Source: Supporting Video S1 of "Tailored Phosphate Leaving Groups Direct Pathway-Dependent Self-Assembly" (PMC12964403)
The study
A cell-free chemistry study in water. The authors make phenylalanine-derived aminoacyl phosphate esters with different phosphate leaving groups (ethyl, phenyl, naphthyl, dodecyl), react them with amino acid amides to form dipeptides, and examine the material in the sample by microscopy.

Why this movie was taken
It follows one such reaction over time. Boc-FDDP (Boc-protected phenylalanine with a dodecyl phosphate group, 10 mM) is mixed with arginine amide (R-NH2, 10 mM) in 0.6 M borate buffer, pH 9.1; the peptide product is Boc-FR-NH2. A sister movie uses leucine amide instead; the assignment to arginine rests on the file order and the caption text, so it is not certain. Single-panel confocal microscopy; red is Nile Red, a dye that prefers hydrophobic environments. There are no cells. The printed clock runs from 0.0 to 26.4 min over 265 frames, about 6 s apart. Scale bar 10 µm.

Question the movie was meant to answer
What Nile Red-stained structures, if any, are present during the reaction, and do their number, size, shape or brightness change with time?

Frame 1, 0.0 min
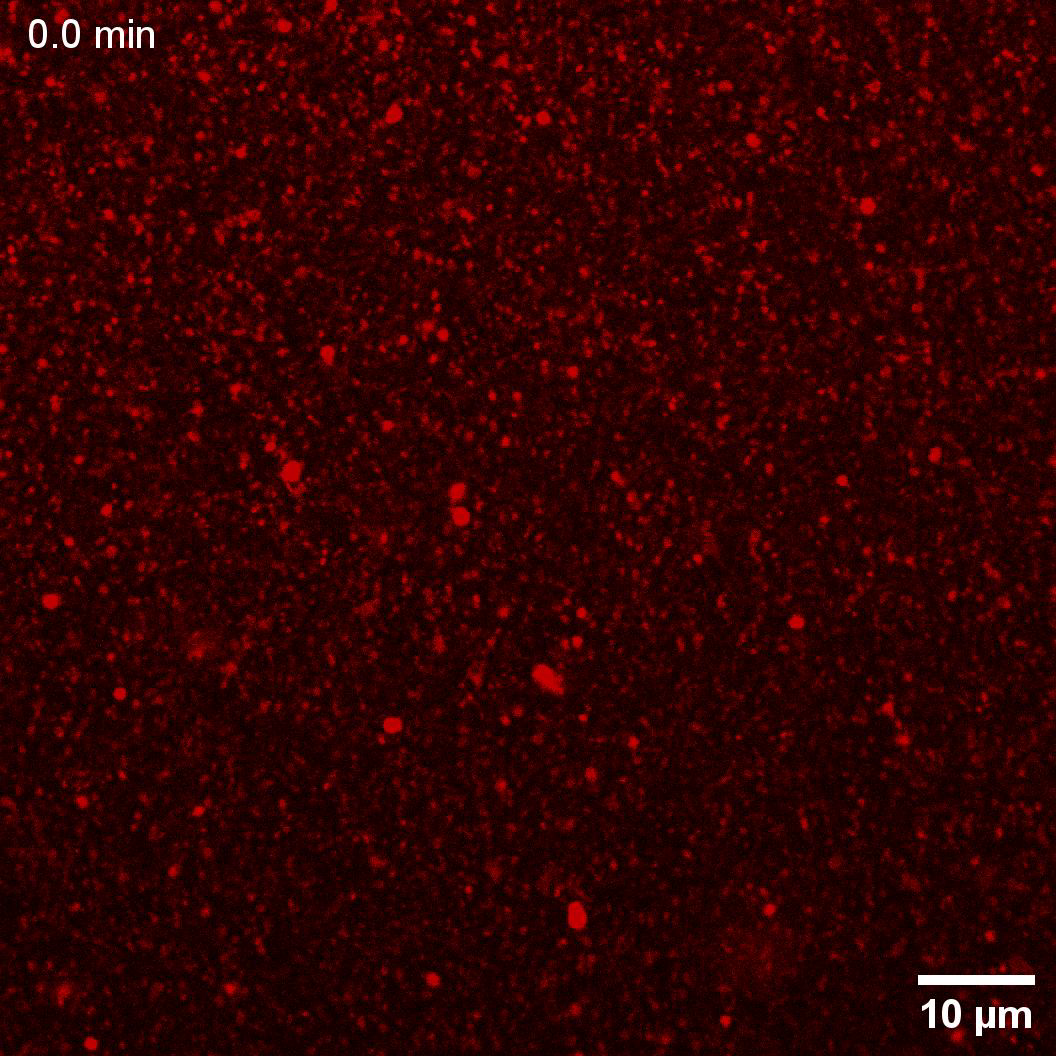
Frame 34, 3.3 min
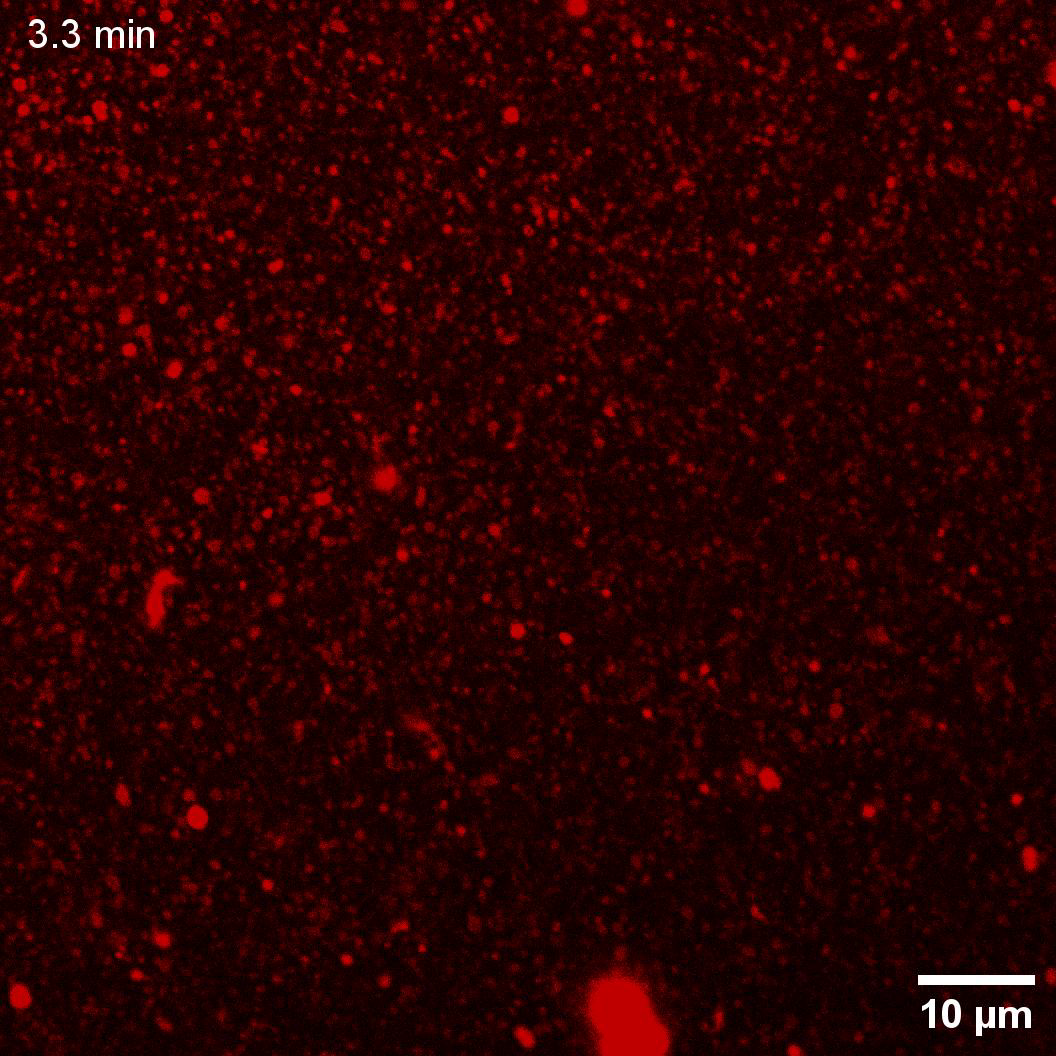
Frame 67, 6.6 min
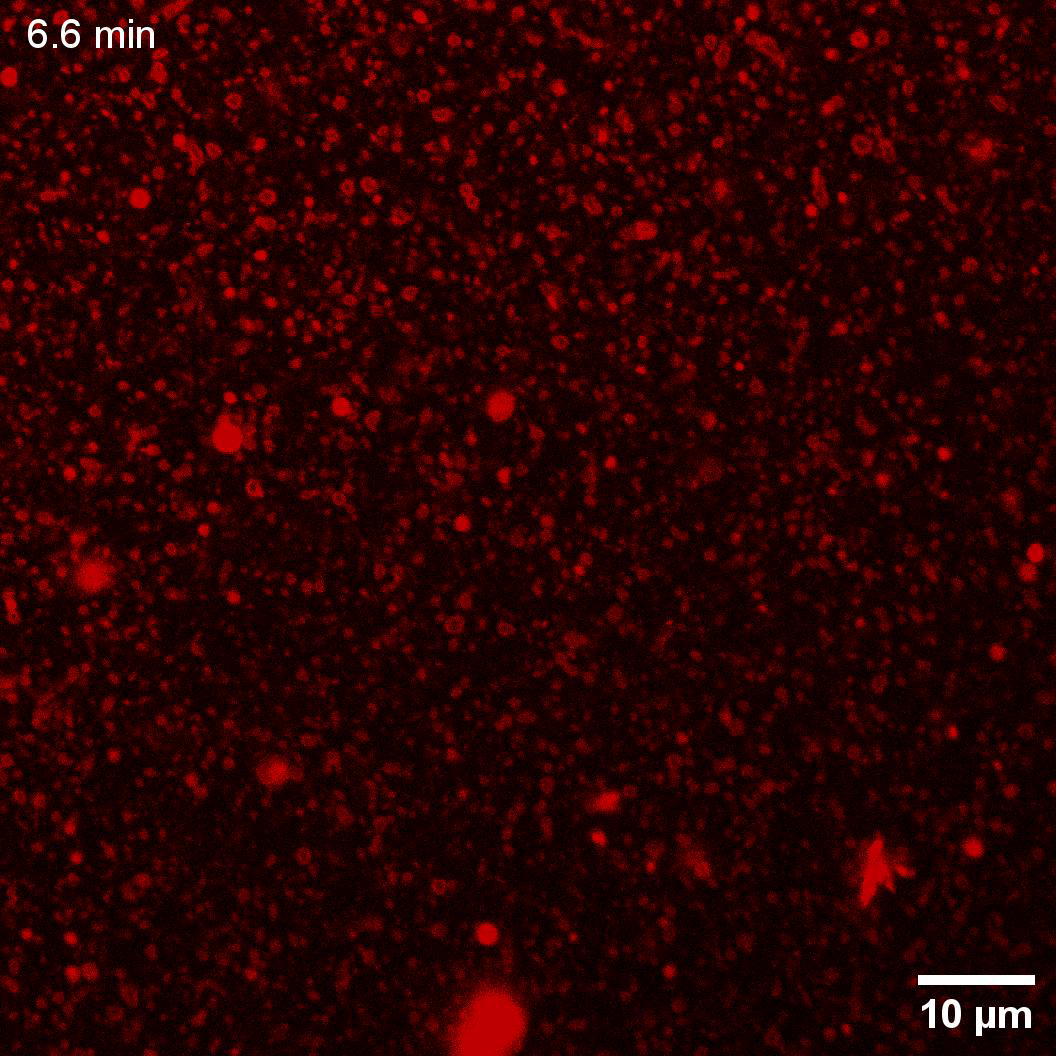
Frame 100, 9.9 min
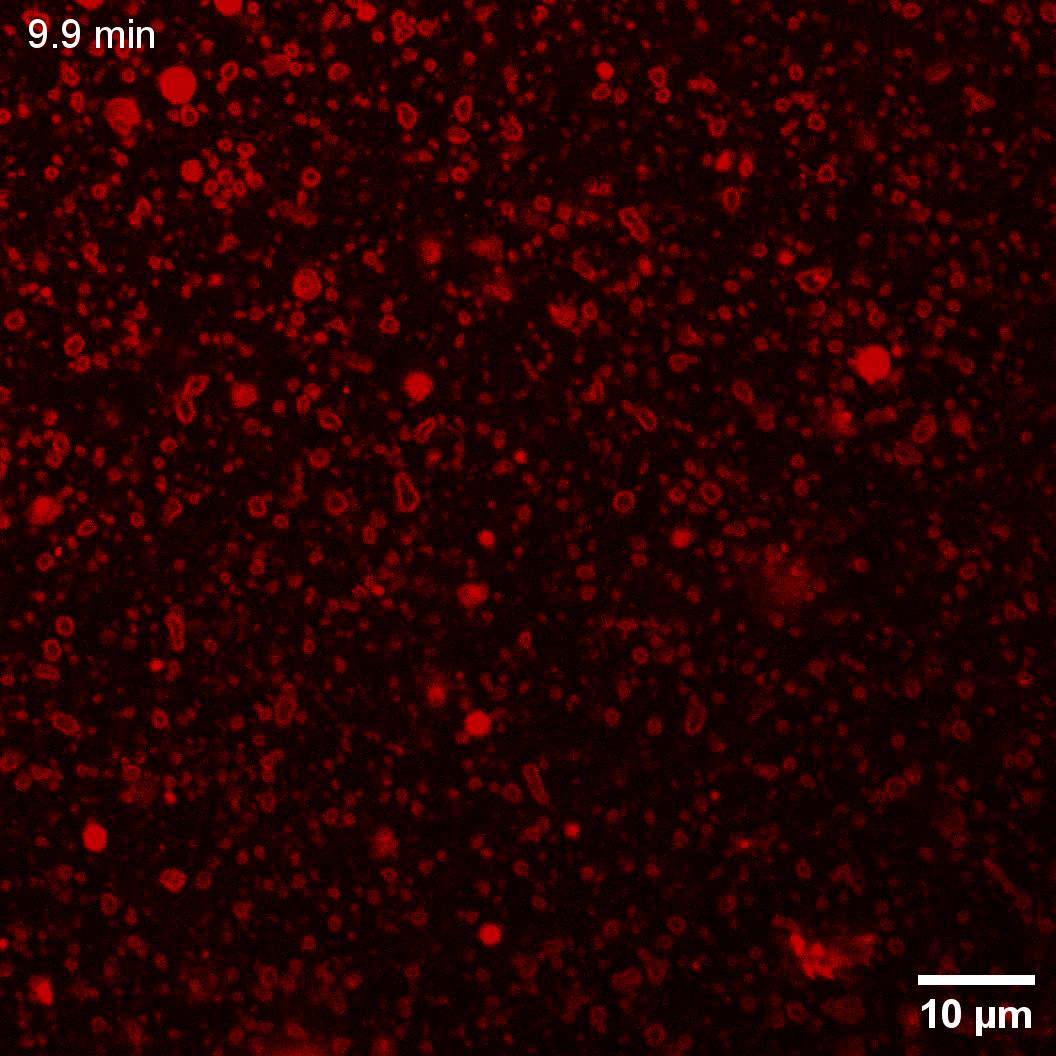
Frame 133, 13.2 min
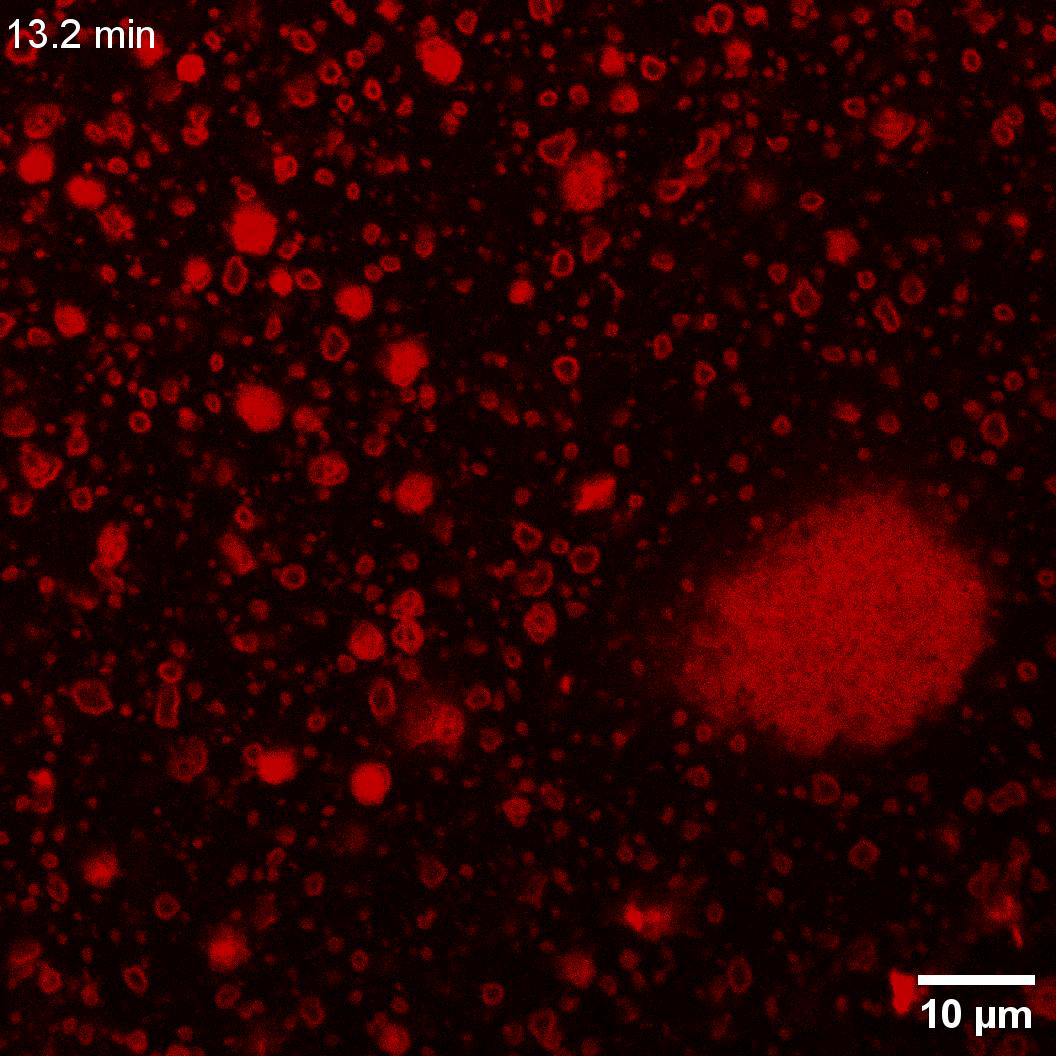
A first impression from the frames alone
Stained phase looks too voluminous for the amphiphile supplied, so it may be mostly water. My notes put stained area outside the giant bodies near 15-20% throughout. In a thin section of a random dispersion, area fraction approximates volume fraction. Yet 10 mM Boc-FDDP (about 514 g/mol from its parts) plus 10 mM arginine amide is well under 1% by mass. Inference: the globules are strongly hydrated (sponge phase, packed vesicles or coacervate), or the imaged layer is enriched by settling or creaming, or section thickness and thresholding inflate the area. Frayed globule margins and water-like gaps in the giant bodies fit hydration. The near-constant area with falling number fits redistribution of existing material more than new condensation.

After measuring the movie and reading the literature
Stained droplets may be watery, but untested
In one movie the stained material covers far more of the image than the dry ingredients could fill in the whole sample, which could mean watery droplets or droplets sinking into the imaged layer, and no measurement here separates the two.

No experiment that would decide this exists in the material: there is no z-stack, phase volume, dry mass, or hydrophilic-dye test of this reaction. Hydration therefore remains an inference from one movie of one field.

What is seen: ten millimolar each of amphiphile and arginine amide would fill about 0.6% of the sample if dry. Stain at a strict half-height threshold exceeds 1% of the plane in 264 of 264 usable frames; without large giant bodies, in 142 of 142. The first reader's 'near 15-20% throughout' fails: in those 142 frames it holds for 0 at half-height and 87 at a low threshold. Area is not constant either, rising from 3.6% to 13.3%, while objects fall from 1346 to 116 and grow from 1.2 to 7.2 um.

What simulation adds: for very small specks, optical section and Otsu threshold turn a true 0.8% into 12%, so the early area is no evidence. For 3 um spheres the inflation is only about a tenth. The late 13% is thus a genuine local fraction of stained material.

Local need not mean bulk. With assumed well depth and density, settled dry solids alone would make a layer 6-19 um thick, and late-sized globules could fall about 2 mm during the movie. Z-FNP droplets that exclude a hydrophilic dye also crowd the plane. The published 5-min image is about 30% covered by eye, unlike the movie. The leucine movie has large stained areas too.

For water: early specks hardly settle, yet frame 1 carries 8-23% of the late plateau signal; rings with unstained lumens appear midway; Z-FDDP droplets do not visibly exclude AF488; hexadecyl phosphate with arginine swells strongly.

Against: cryo-TEM of unreacted FDDP shows filled dense spheres; the authors infer a hydrophobic interior; the simulation does not reproduce frame 1's bright tail; the mean-signal trend reverses with background choice, falling from 21% to 16.5% or rising from 9% to 15%; early half-height area first fell.

I give about 50% to globules holding more water than solids and 30% to settling as the main cause. The paper, in what I read, reports no volume or water content. Redistribution versus new condensation cannot be judged from one plane.

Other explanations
(a) Settling or creaming, without strongly hydrated globules: about 30% as the main cause. FOR: 63x oil objective with 8-well slides; for an assumed 1-3 mm depth, dry material would form a 6-19 um layer, and a 3.5 um-radius globule falls about 2 mm in 26 min at an assumed 50 kg/m3. Z-FNP droplets that exclude AF488 also crowd the plane at 10 mM. Fig. 2d at 5 min is about 30% covered by eye against about 4-15% in the movie around 5 min: coverage is not a reliable bulk volume. AGAINST: does not act on sub-micron specks; total mean signal with fixed offset does not rise (21% to 16.5%), though it rises with local background removed. Imaging depth is not stated and settling was not seen directly. 
(b) Section thickness and threshold: about 15% as the main cause overall. FOR: at a true 0.8%, 0.15 um specks give Otsu 12% against 14.5% observed in frame 1. AGAINST: fails late. 
(c) Changing Nile Red brightness, display gamma or clipping: about 5% alone; undermines the dye ratio, not late area. 
(d) Redistribution versus new condensation: undecided. Mean signal outside giants falls (48 to 36) while half-height area rises; one plane cannot separate them.

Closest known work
Nearest: PMC10742572 (opened, passages): hexadecyl phosphate neutralised with L-arginine takes up so much water that 10 mass% gives a viscous sample with no visible phase separation, d = 35 nm. Same: long alkyl phosphate with arginine, swollen phase. Differs: C16, free arginine, no acyl transfer, bulk X-ray data. Left as new if true: a water-rich phase of micrometre globules formed during acyl transfer from a dodecyl phosphate ester; this is not shown here. 
PMC12669041 (opened): quantitative phase imaging of condensate composition, with dense-phase volume checked against a lever-rule prediction; the proper form of this argument, on proteins. 
PMC11323023 (opened): short-peptide coacervates; no volume budget in passages read. 
PMC11790832 and PMC12435440, opened: related aminoacyl phosphate esters; no water content found in passages read. 
Not opened: PMC10870063, PMC13679080, PMC13558899.

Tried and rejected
First area script returned nothing, replaced by checks. First simulation crashed for 3 um spheres, redone with a larger box. Registration: low frame-to-frame correlation early (about 0.1), 0.7-0.8 late, so early specks are mobile. Tracking shows collective drift and growth of some globules (for example 4.4 to 8.2 um) but cannot tell vertical arrival from lateral entry; not used as a settling test. Otsu on pure noise 51%, so Otsu alone was not trusted. The mean-signal ratio as a hydration measure was downgraded because its trend reverses with the background choice and the simulation does not fit frame 1. Figure pixels could not be measured; figure coverage is by eye.

